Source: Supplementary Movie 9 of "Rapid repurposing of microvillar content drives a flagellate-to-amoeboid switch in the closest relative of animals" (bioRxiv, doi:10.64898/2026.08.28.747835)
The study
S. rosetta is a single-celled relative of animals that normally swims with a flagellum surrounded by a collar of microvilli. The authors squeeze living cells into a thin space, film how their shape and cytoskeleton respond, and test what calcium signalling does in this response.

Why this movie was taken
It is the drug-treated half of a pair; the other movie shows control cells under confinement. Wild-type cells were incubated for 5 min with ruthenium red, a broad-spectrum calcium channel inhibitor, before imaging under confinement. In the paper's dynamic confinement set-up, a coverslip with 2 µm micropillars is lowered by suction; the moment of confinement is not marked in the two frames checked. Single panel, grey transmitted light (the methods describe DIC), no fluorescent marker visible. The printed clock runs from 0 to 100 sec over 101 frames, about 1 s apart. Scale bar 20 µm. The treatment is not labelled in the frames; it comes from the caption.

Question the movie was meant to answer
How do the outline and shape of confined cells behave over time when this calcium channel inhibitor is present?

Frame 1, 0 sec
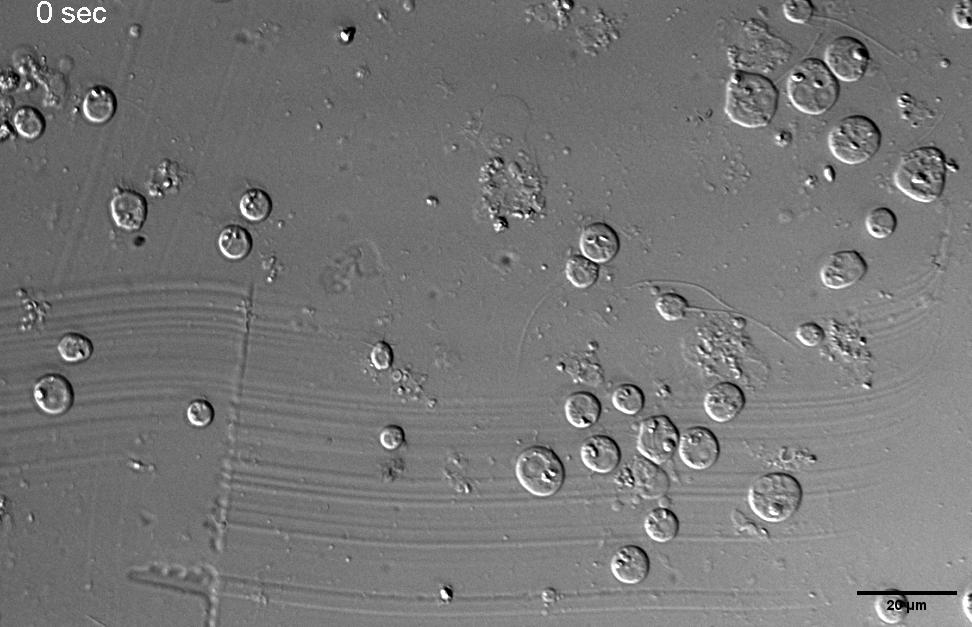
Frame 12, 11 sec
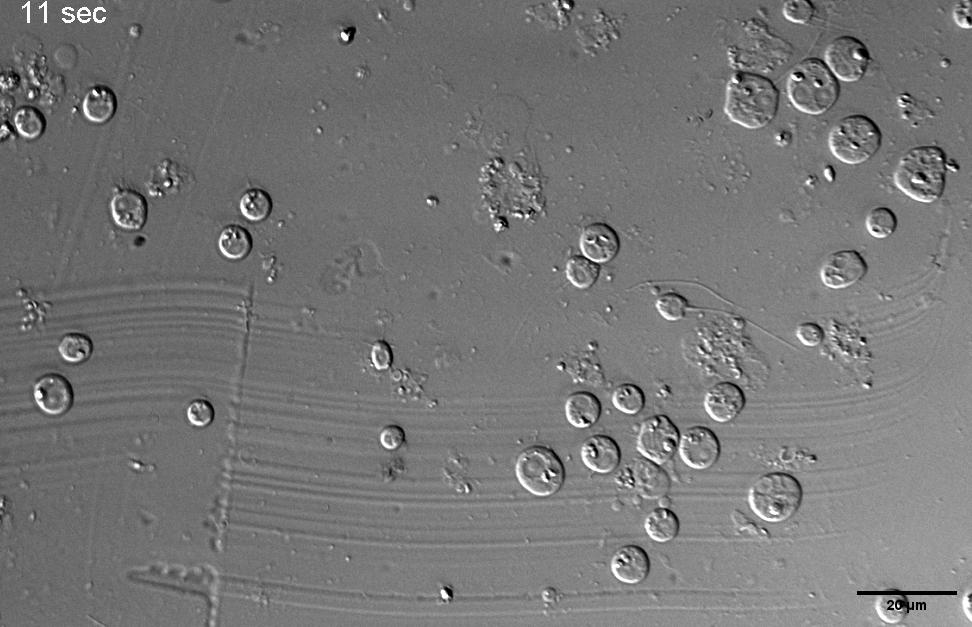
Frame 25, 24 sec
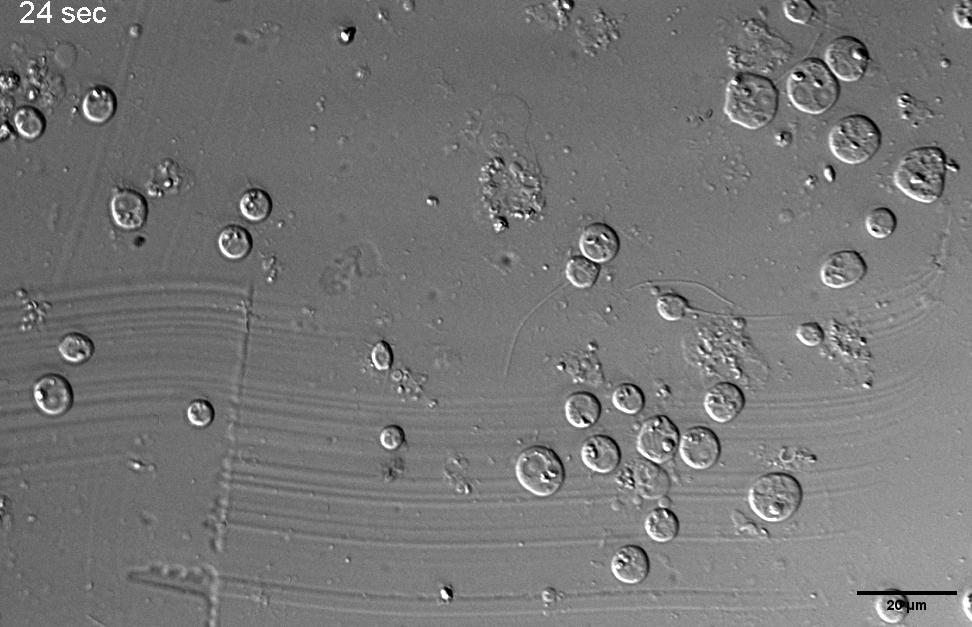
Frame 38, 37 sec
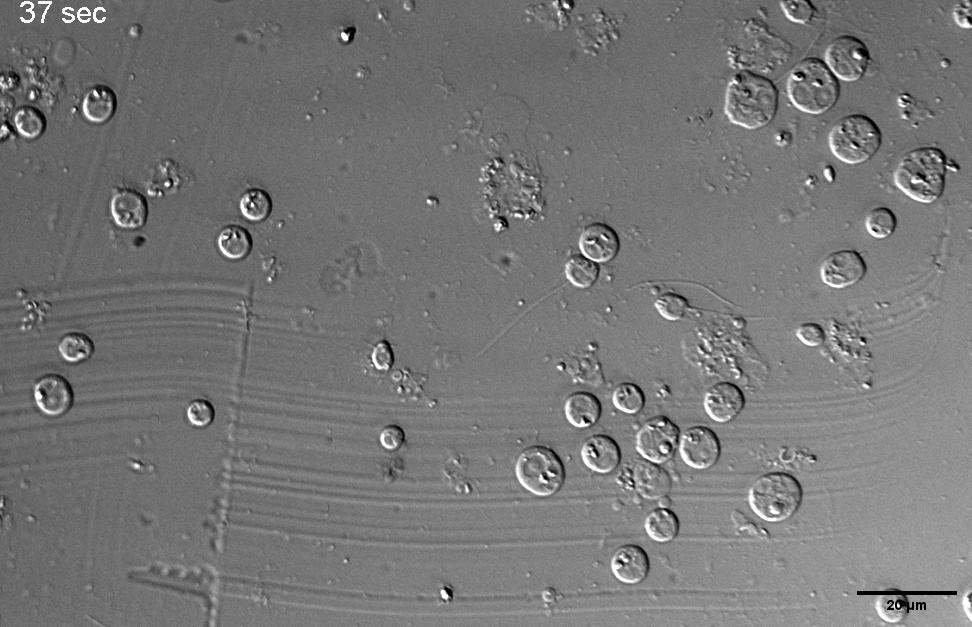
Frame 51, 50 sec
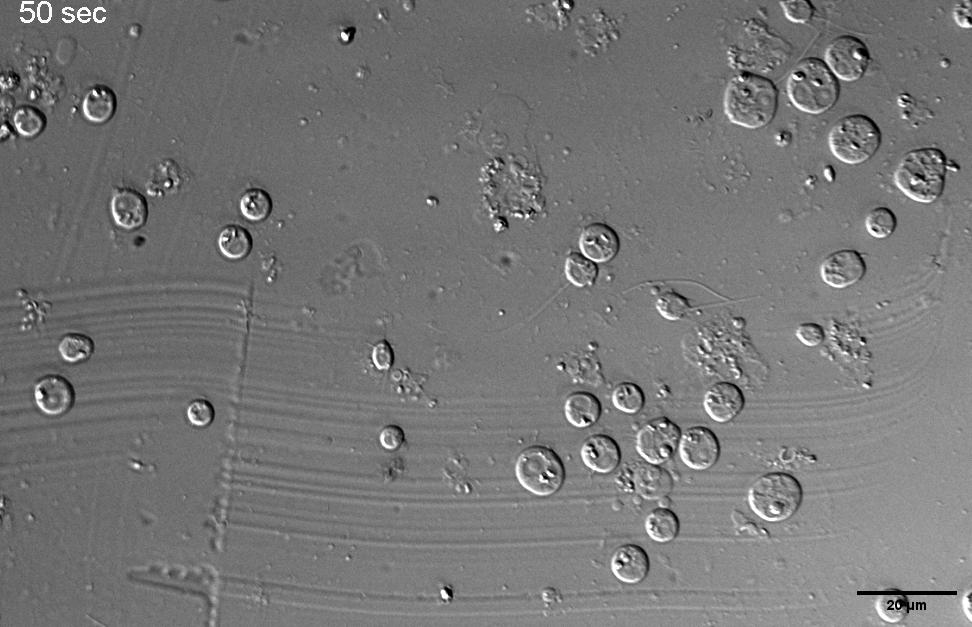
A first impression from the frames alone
One flagellum sweeps one way for over a minute while its visible length collapses, after its tip leaves a neighbouring cell. Seen: the straight filament first reaches the neighbouring small cell. Its tip leaves that cell between about 20 and 28 sec. It then turns through horizontal to steeply upward, and the length in view falls to a few µm by about 85 sec. The shaft stays sharp in single frames, unlike a fast beat. The cell keeps fine lines like collar microvilli. Inference: flagellar retraction may have started while the collar persists, which would separate two steps of the amoeboid switch under ruthenium red. Alternatives are release of an adhesive tip and recoil, or the whole cell rolling so that the flagellum tilts out of focus. The order (contact lost, then sweep, then shortening) is not explained by the background.

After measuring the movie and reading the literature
One confined cell's flagellum appears to shrink
In 1 of 2 trackable flagellated cells filmed under squeezing with a calcium-channel blocker, the visible flagellum swings round and shortens from about 20 to 3-6 micrometres while fine collar lines can still be seen; this most likely is the flagellar retraction already known in confined cells, though tilting out of focus is not excluded.

A squeezed choanoflagellate gives up swimming: it retracts its flagellum, resorbs its collar and blebs. The preprint argues that calcium drives this switch and blocks it with ruthenium red, scoring calcium and blebbing. The flagged cell asks whether the flagellum obeys the same block.

First, what could not be settled. There is no z-stack or tubulin label, so shortening cannot be fully separated from tilt. A test of whether the late shaft stands above background did not pass; bright objects contaminated the background, but the last lengths remain weakly supported. And this is one cell: of two treated cells whose flagellum can be followed, one shortens and one keeps it.

What is seen is as described. The filament is about 20-22 um long until clock 24 s, about 16 um at 41 s, 10-11 um at 61 s, 9 um at 73 s and 3-5 um at 99 s, a slope near 0.2 um/s. It turns through about 90 degrees in fits: a dip, a pause, a one-frame jump at 43-44 s, then a climb. The touch on the neighbouring cell is only overlap in projection. The second filament has no visible attachment to this cell and moves mainly when the first one meets it. Fine collar lines remain visible near the end.

Is the shortening real? Probably. Contrast in this optical method depends on direction, but at similar angles either side of the weak direction, near 32 degrees, the length differs about threefold. The visible remainder keeps its profile spacing, and the tip meets an in-focus filament when already short. Against this, the distal part blurs at 24-33 s, strength near the base falls, and the neighbouring treated flagellum itself fades in early frames, so focus can hide length here. I put retraction at about 70% and tilt at 18%.

The order, flagellum first and collar later, is already published: the 2021 eLife study, which I opened, reports flagella retracted within minutes while microvilli initially persist, and the preprint shows such transition cells without drug. In the untreated control movie, 1 of about 6 visible flagella shortens clearly. So the order does not show that the drug separates two steps.

What is left as new is small: one cell in a treated sample appears to retract its flagellum, while the paper's ruthenium red figure, 2K-M, plots only calcium and blebbing. Whether retraction needs no calcium pulse, or this cell escaped the drug, is untested. Scoring flagella in calcium-reporter cells with and without the drug would decide.

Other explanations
1) Flagellum tilting or curving out of focus: about 18%. For: distal blur f25-34, falling ridge strength, the neighbour flagellum fading at f5-30. Against: late profile spacing unchanged, encounter with an in-focus filament at f60-75, nominal 2 um gap (local height unknown). 
2) Release of an adhering tip and recoil: probably contributes to the turn and the f44-45 jump, but does not by itself shorten; about 5% as sole cause. 
3) DIC direction alone: below 3%. 
4) Flow or drift: below 3%; drift under 0.8 px, second filament moves mainly when met. 
5) Gliding on an adhered flagellum: below 3%; the cell body stays in place. 
6) Breakage: below 3%; no severed piece seen and the change is gradual.

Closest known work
Nearest, opened by passages: PMC7895527. S. rosetta under 2 um confinement retracts its flagellum within minutes, most within 500 s, while microvilli 'initially persisted'. Same: flagellum first, collar still present, minute scale. Left as new: only that one cell did this in a sample treated with ruthenium red. 
PMC7358129, opened by passages: ruthenium red reduces capsaicin-induced flagellar shedding in Chlamydomonas; same drug, different process. 
PMC3679542, not opened, abstract in search only: flagellar surface adhesion and gliding in Chlamydomonas. 
Freire-Delgado & Brunet 2025 (Current Biology), choanoflagellate flagellar gliding: not opened, known from the source paper's discussion.

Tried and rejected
First automatic trace failed, redone in a check. Cell outline area and roundness dropped because the mask merged with filament and debris. Neighbour-flagellum kymograph unreadable; single frames used. Two shear-axis values (72, 80 deg) came from badly centred circles; four others agree within 6 deg. Amplitude test of the late shaft run twice, not passed either time, background contaminated by bright objects. At f80 a check gave the opposite profile sign to f74 and f86, so that single fit probably took another line. My earlier statement that the neighbour flagellum stays long throughout was too strong and is withdrawn: it is long at f43-100 but faint or shorter at f5-30. Searches for ruthenium red with flagellar shortening and for choanoflagellate gliding found no matching paper.

